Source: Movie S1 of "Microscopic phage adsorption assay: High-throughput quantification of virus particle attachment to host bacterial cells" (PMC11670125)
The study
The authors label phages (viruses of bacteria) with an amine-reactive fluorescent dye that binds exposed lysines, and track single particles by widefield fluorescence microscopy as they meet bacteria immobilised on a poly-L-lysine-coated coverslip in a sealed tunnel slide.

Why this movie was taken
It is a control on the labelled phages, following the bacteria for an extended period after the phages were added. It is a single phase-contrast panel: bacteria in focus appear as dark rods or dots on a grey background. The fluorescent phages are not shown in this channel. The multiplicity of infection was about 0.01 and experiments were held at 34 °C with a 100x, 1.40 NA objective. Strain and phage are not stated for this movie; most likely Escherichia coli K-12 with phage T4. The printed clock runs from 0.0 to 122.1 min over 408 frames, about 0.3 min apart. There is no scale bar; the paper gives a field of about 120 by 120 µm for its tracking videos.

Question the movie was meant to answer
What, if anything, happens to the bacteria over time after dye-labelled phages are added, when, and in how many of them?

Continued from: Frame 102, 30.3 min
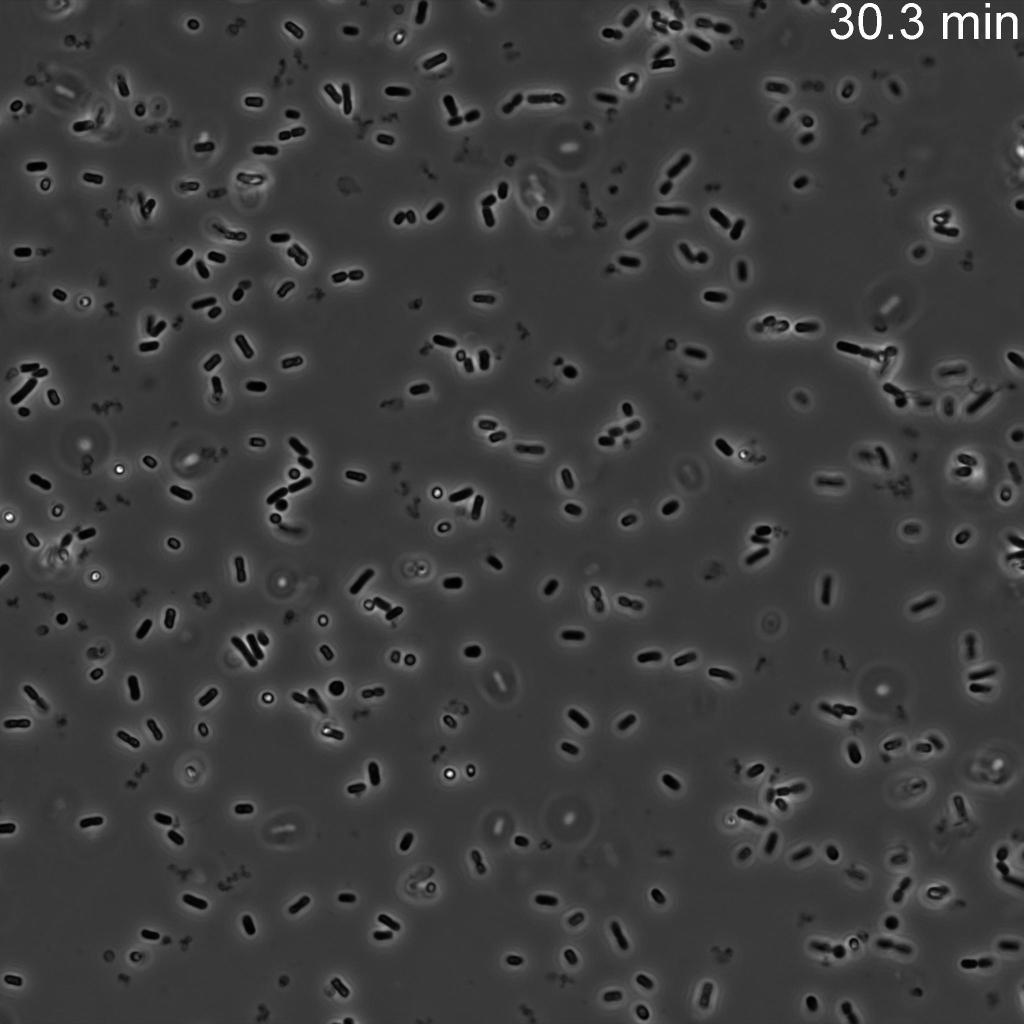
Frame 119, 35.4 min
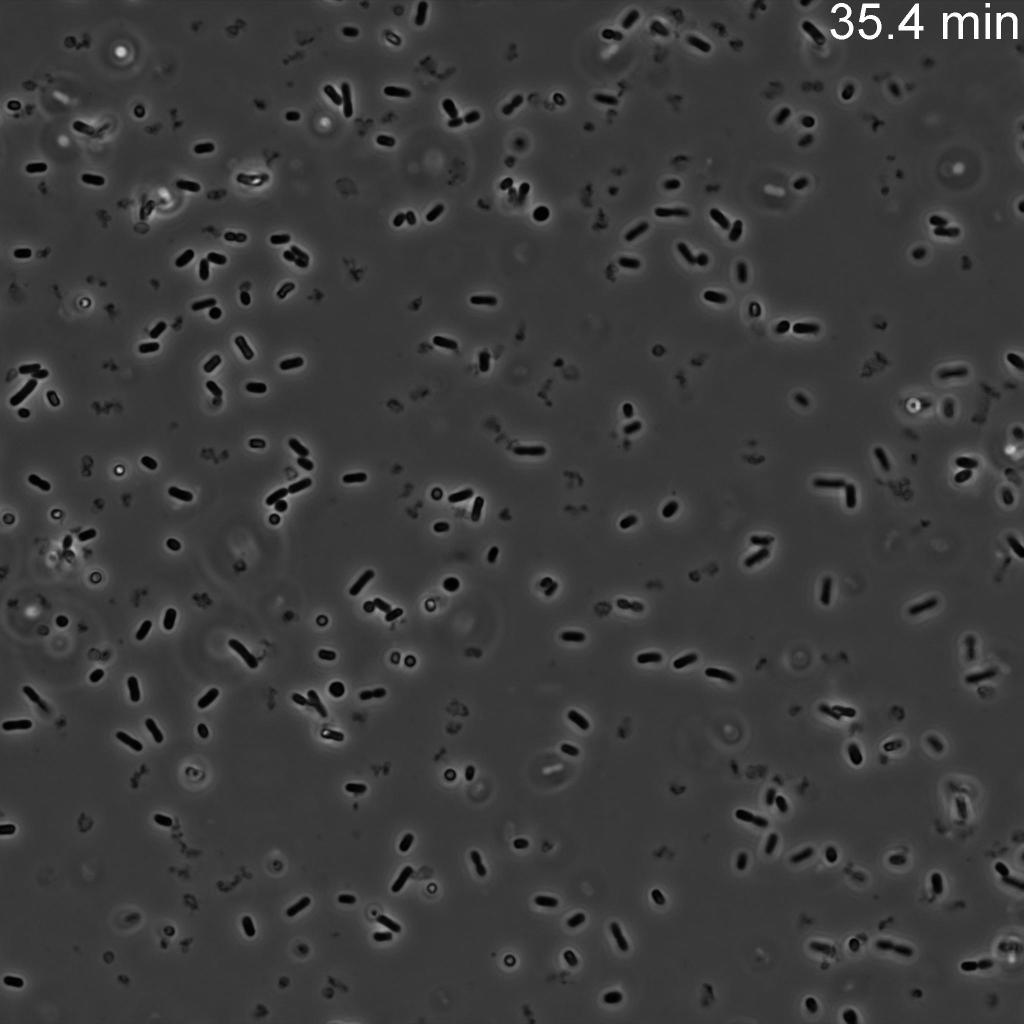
The wave of lysis is near its height: about 45 attached bacteria burst in these 5 min, close to nine per minute, out of roughly 200 still in focus. One rod right of mid-field is whole at 31.2 min and residue by 32.1. Farther left and lower, one pinched rod becomes a faint grey remnant between 33.0 and 33.6 min while its close neighbour stays dark. The population rate rises and falls together, yet each loss is abrupt and strikes one cell at a time, which fits sudden wall failure and argues against a gradual, shared decline.

Roughly a quarter of these cells are seen as a plump or spherical body in the frame before they vanish, so the wall usually fails seconds before the membranes. A short, plump rod left of mid-field is at that stage now. The large lower-left sphere remains an exception.

The peak comes about 28 min after the cluster of bursts in the first 8 min, close to one T4 cycle in well-fed cells. Infection of neighbours by progeny is therefore plausible, but a shared stress acting at about half an hour could also do it. Attachment still occurs: one rod lands right of mid-field, then settles against a neighbour by 33.6 min.

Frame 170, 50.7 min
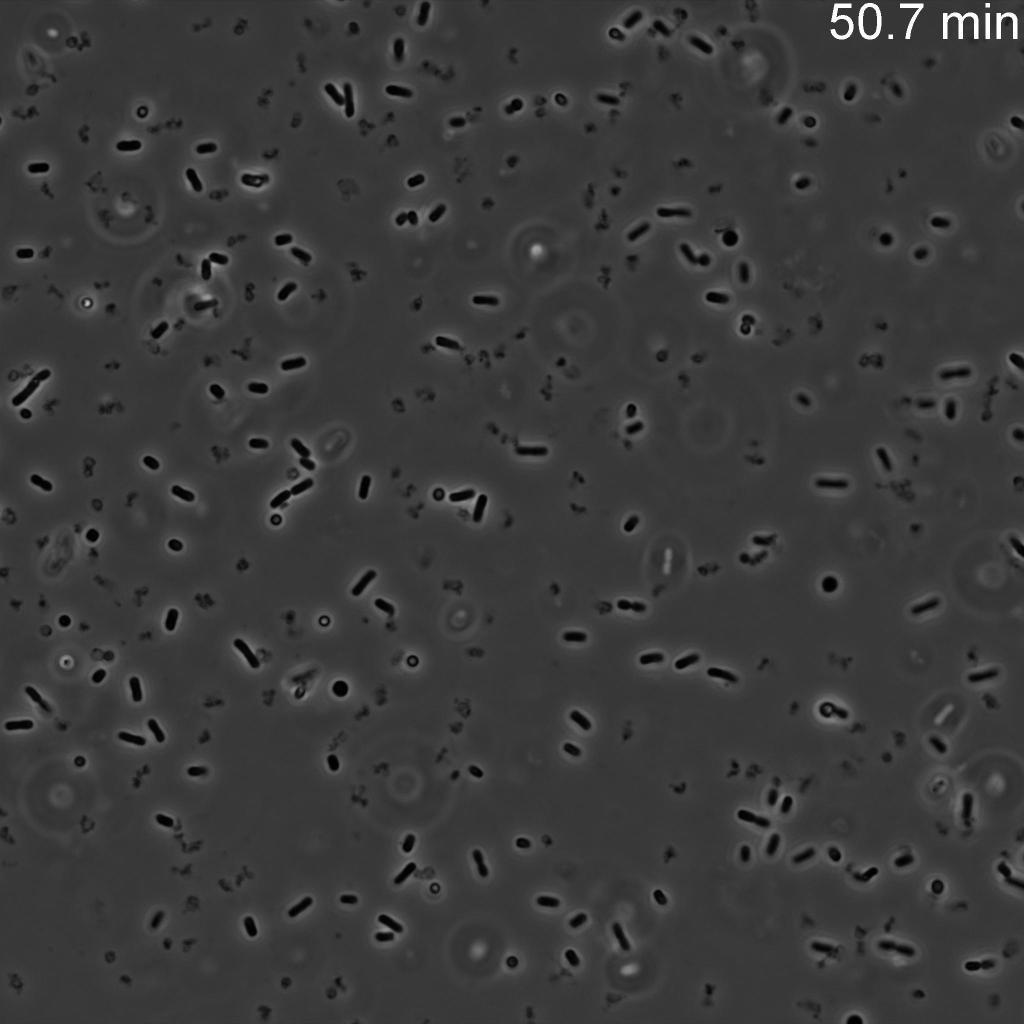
The wave of lysis subsides. About thirty more bacteria burst between 35.4 and 42 min, but only about six in the following 9 min, so the loss rate falls several-fold while well over a hundred cells still stand. Roughly a third of the cells attached in the first minutes remain dark. In the upper left, one rod is whole at 37.8 min, gone by 40.5 and leaves specks. The vertical rod beside a horizontal one at right bursts at 35.7 min, but its debris drifts off and leaves clean glass by 40 min, so loss without residue does not prove detachment.

Rounding continues, usually for one frame only: the plump rod left of mid-field is a dark sphere at 35.4 min and residue at 35.7. Other spheres last: one near mid-field is present until at least 45.6 min and gone by 48.0, and a vertical rod right of mid-field becomes a sphere by about 45 min and is still dark.

One rod left of mid-field swings to new angles around nearly the same spot, probably held at one point and turned by Brownian motion or a flagellum.

A peak and fall suit a cohort of cells infected at about the same time. Survivors may have escaped infection, resist it or produce phage slowly; they show no clear growth.

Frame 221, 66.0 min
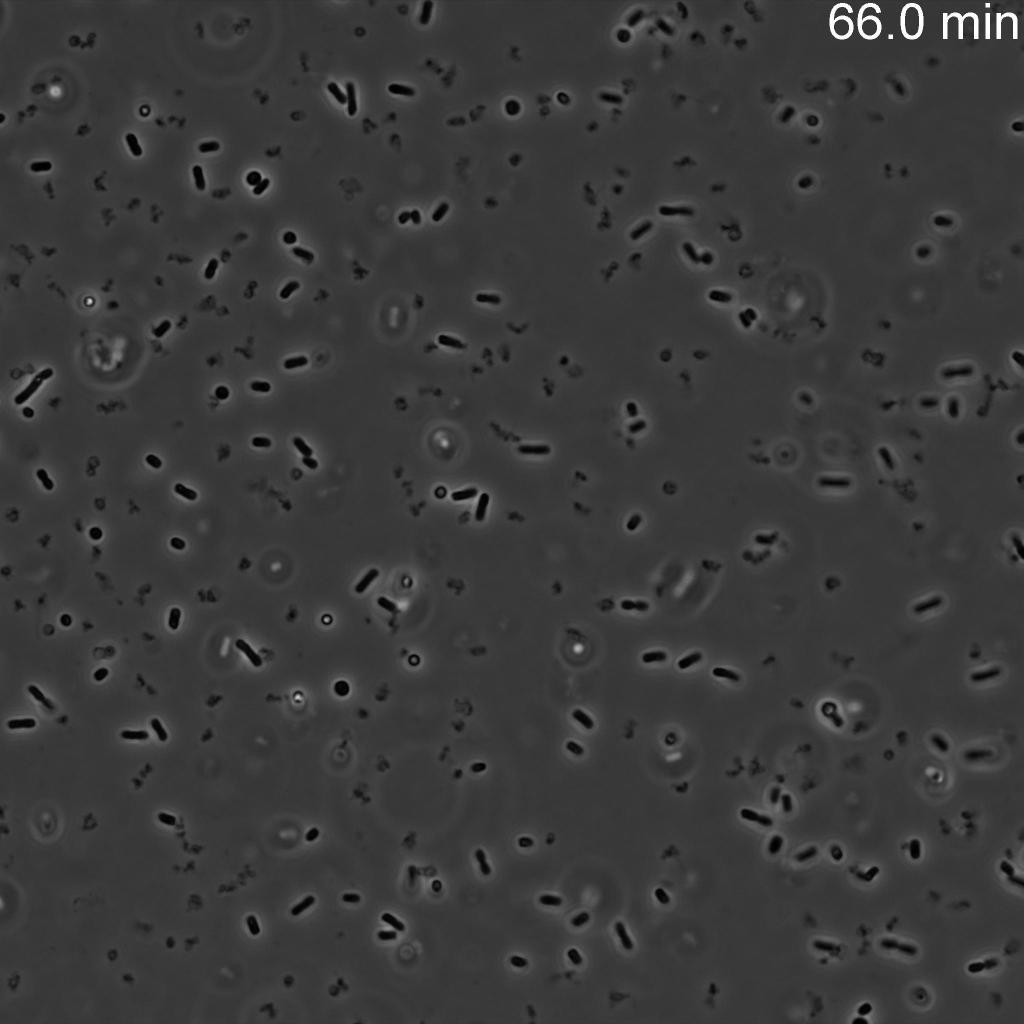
The bacteria now fail only occasionally: about ten cells burst in place in 15 min, less than one per minute, while most of those present at 50.7 min survive as dark rods. Left of mid-field, two end-to-end rods and their rounded neighbour are intact at 60.9 min but only specks by 63.6, whereas the rods just above them persist. A short rod in the upper centre fades in place to a grey remnant. The swinging rod left of mid-field goes by 63.6 min without clear residue, so it probably detached.

Rounding precedes some losses, briefly or for long. One rod in the left half is a sphere at 61.2 min and residue in the next view, while a plump rod there becomes a sphere by about 55 min and is still dark at 66.0. The sphere right of mid-field emptied at 51.3 min into a faint ring, and the large lower-left one endures.

The rate is roughly a tenth of that at 30-35 min, with no new peak about 27 min after it. If that wave released phages, most remaining cells did not respond with another burst; resistance, lysis inhibition, poor access to phage or slow metabolism could explain this, and so could a stress that has already killed the sensitive cells.

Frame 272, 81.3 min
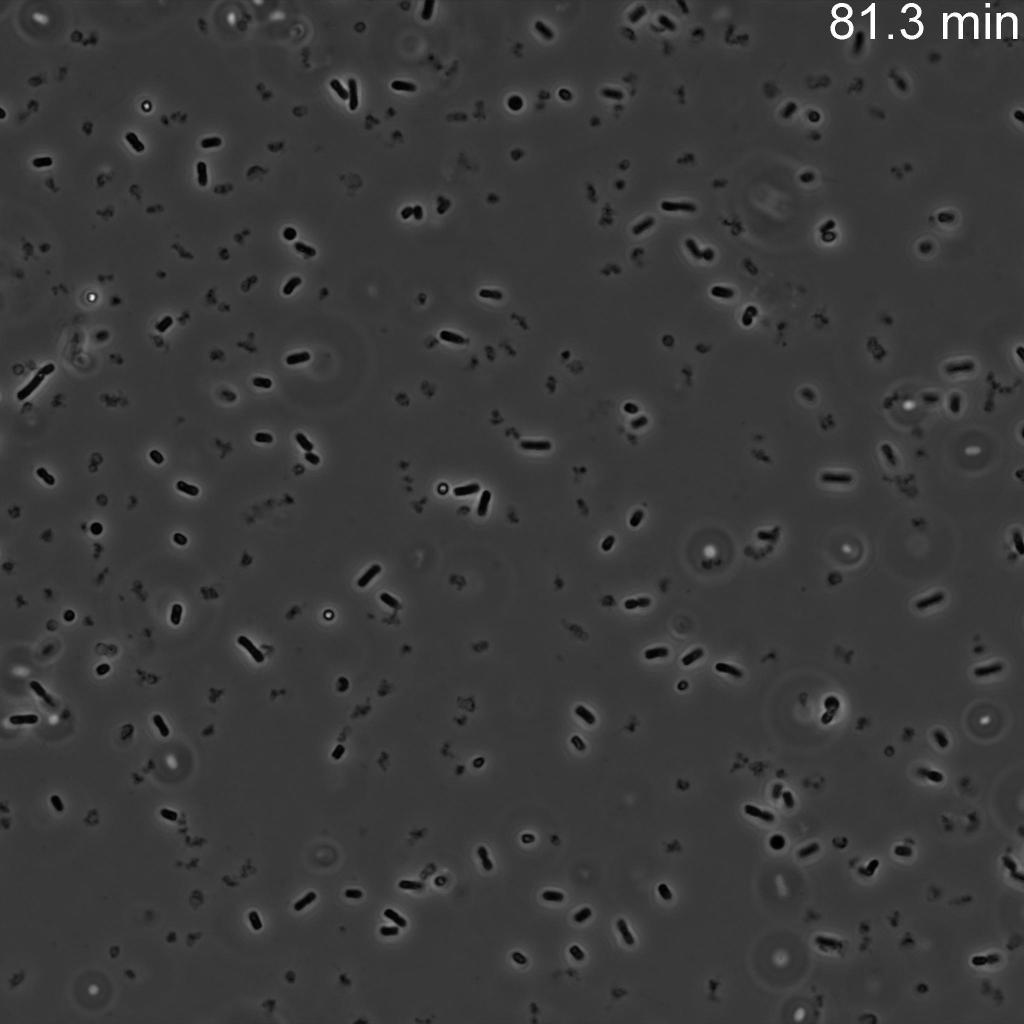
The bacteria's wall failure and final membrane rupture can be separated by a long interval. The large lower-left cell, plump at 2.4 min and round by about 12, stays dark until 75.6 min and is a shrunken remnant at 76.2, so its membranes held the cytoplasm for more than an hour and then gave way within about half a minute. Another sphere above it lasts until 76.2 min and is lost by 78.6. At lower right, a plump rod becomes a new dark sphere.

Such endurance does not exclude endolysin. In phage lambda, holin, endolysin and spanin open the inner membrane, wall and outer membrane in turn, and cells lacking spanin function end as spheres bounded by an intact outer membrane (PMC10865782). A long-lived sphere could therefore be stalled before that last step; but this cell was already rounding in the first minutes, so wall stress from the slide or medium, or infection before the recording, would also explain it.

Several rods also fail or vanish: one in the upper centre leaves specks, and one of a lower-left pair goes between 78.6 and 81.3 min. Most attached rods stay dark without clear growth, a few new ones attach, and losses stay well below the rate of half an hour into the movie.

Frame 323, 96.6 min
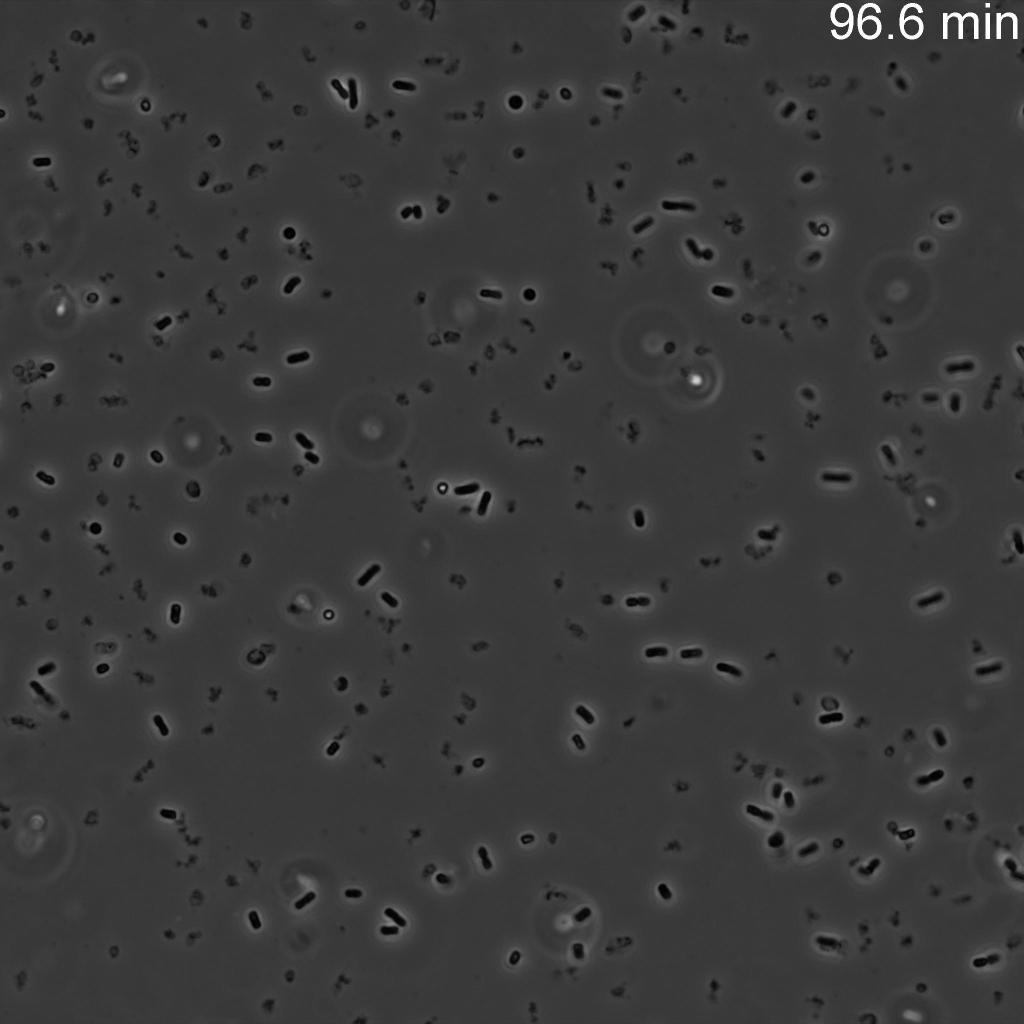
The attached bacteria are still failing one at a time, and several now show the whole sequence from rod to sphere to ghost. The long rod in the left half, below mid-height, is a rod until 95.1 min, shortens at 95.4, is a dark sphere at 95.7-96.0 and a pale-centred ghost at 96.3, so its wall gave way first and its cytoplasm escaped within about a minute while the envelope stayed stuck. The central horizontal rod takes the same path faster: dark rod at 95.1 min, sphere at 95.4, specks at 95.7. At lower right, a rounded cell has become a pale ring while the rod touching it remains dark.

Another left-half rod is intact at 89.1 min, a dark sphere at 89.4-89.7 and already grey at 90.0, then keeps that greyness to 96.6. Leakage is therefore quick even when the empty envelope stays whole.

This order fits loss of the wall under turgor before the membranes open, which endolysin or other wall damage could cause. A sphere newly present in the upper centre probably landed already rounded, so rounding may not require polylysine contact. About a dozen cells are lost, scattered across the field, and persistent rods still show no clear growth. Phage infection and slide stress therefore both remain plausible.

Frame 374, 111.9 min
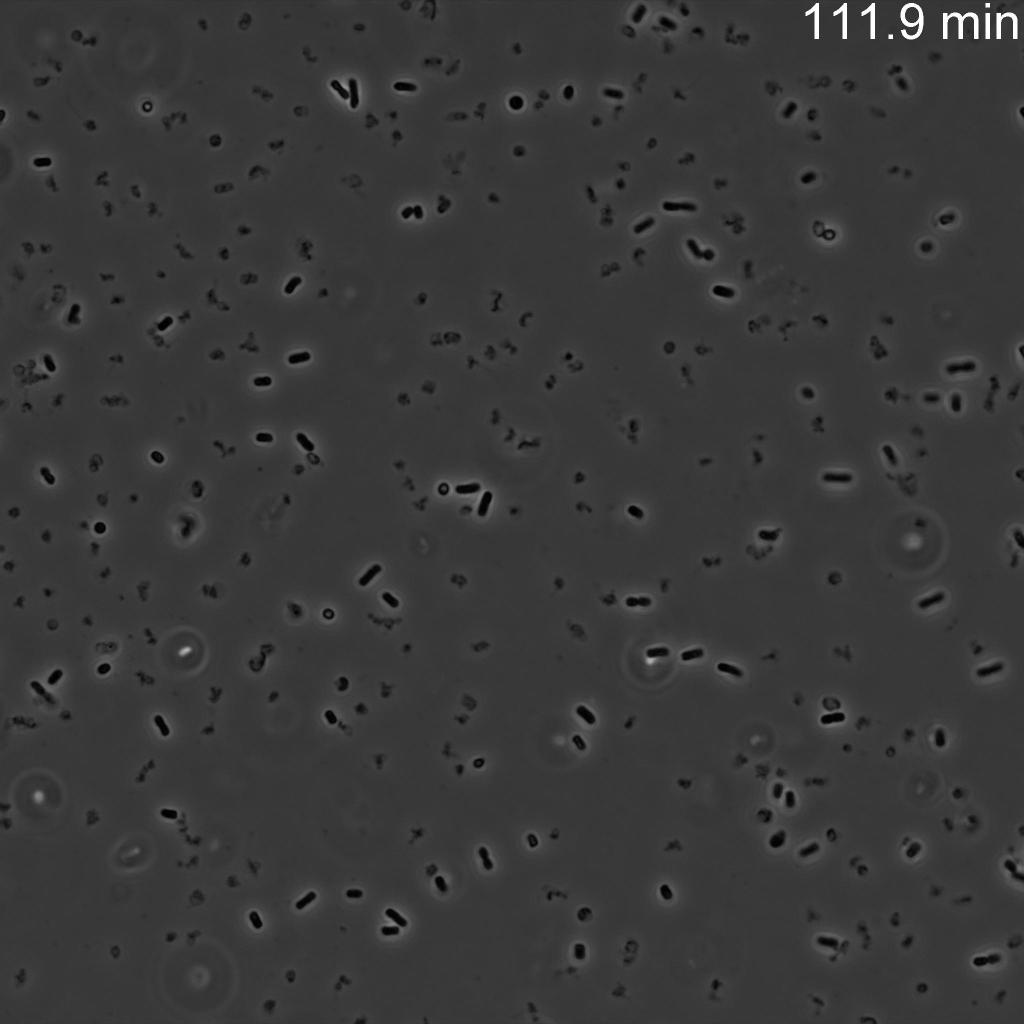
The bacteria are still losing membrane integrity one by one, at well under one cell per minute and with no late surge. The clearest case is in the left half: the lower rod of an end-to-end pair stays dark until 107.4 min and is a pale-centred ghost at 107.7, so it has probably spilled its cytoplasm while its envelope stayed stuck. Its partner remains dark, so whatever kills these cells acts on individuals rather than on everything nearby. At lower right, a rod has become a grey remnant.

Some losses are probably detachment. A plump rod left of mid-field goes between 99.0 and 101.7 min, leaving little behind. A dark sphere at upper left leaves its site by 99.0 min, when a similar sphere appears farther down beside a rod, then goes too. If it is one cell, rounded cells can drift off intact, so a vanished sphere need not have burst.

Two other spheres persist, and surviving rods have not visibly lengthened. The wave at about 22-42 min has had no successor in the hour and more since, as if the remaining cells were resistant, poorly infected, too inactive to make phage, or tolerant of the stress that killed the rest.

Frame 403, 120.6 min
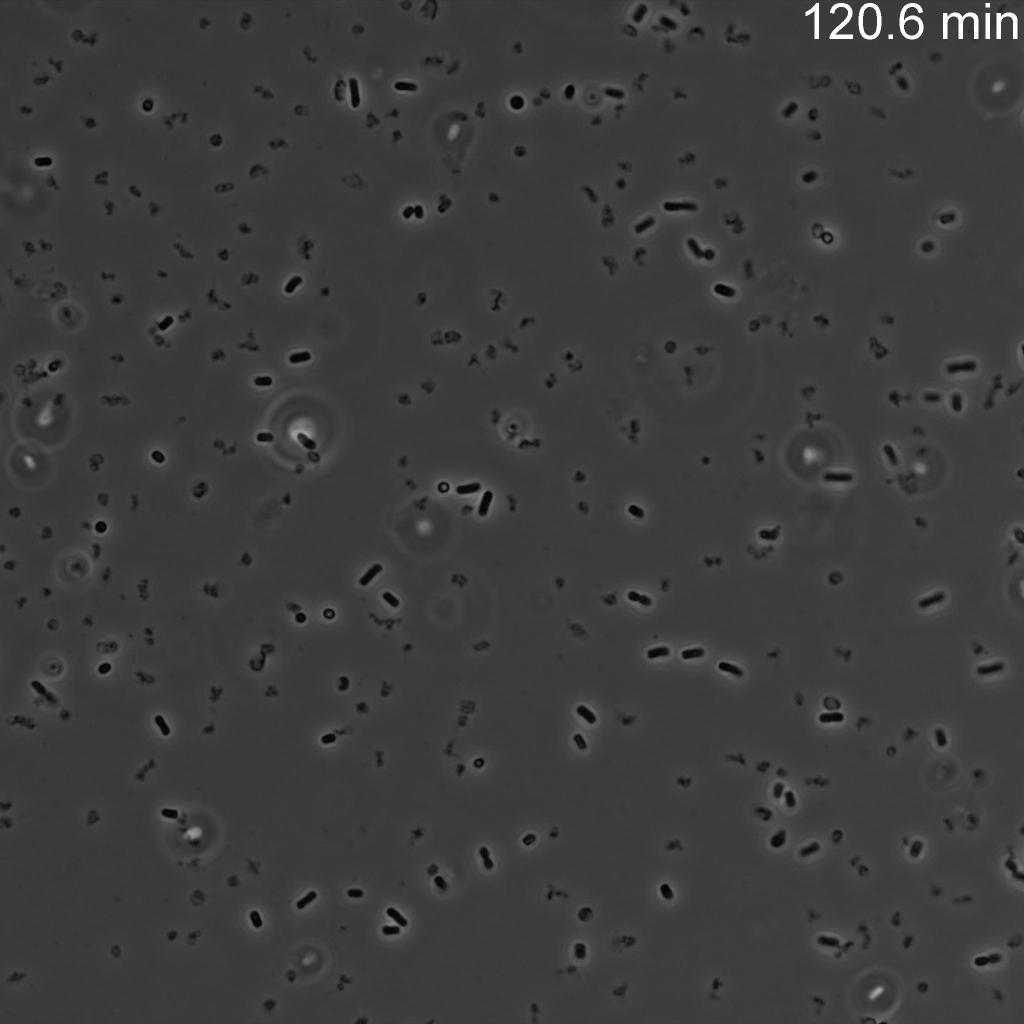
The bacteria end the recording in a slow decline: a few more lose their envelopes, while roughly 70 attached cells stay dark and rod-shaped, with no late burst of lysis. In the upper-left V-shaped pair, one rod shortens at 114.0 min, is a dark sphere at 114.3 and an elongated pale ghost at 114.6, so wall failure and loss of cytoplasm took under a minute; its partner touching it stays intact. At right, a short cell fades to a grey remnant and a rod at the edge breaks into pieces. Others at lower left vanish without clear ghosts and may simply have detached.

Loose cells still visit the glass. Three rods lie in focus right of mid-field at 114.9 min and are gone by 116.4, so residue or adsorbed protein has perhaps made the polylysine less adhesive.

After two hours the pattern is early bursts, a strong wave around half an hour and then sparse losses in cells that never grow. That is what successive phage infections could produce, but a timed response to slide stress could look similar, and a phage-free control would be needed to separate them.

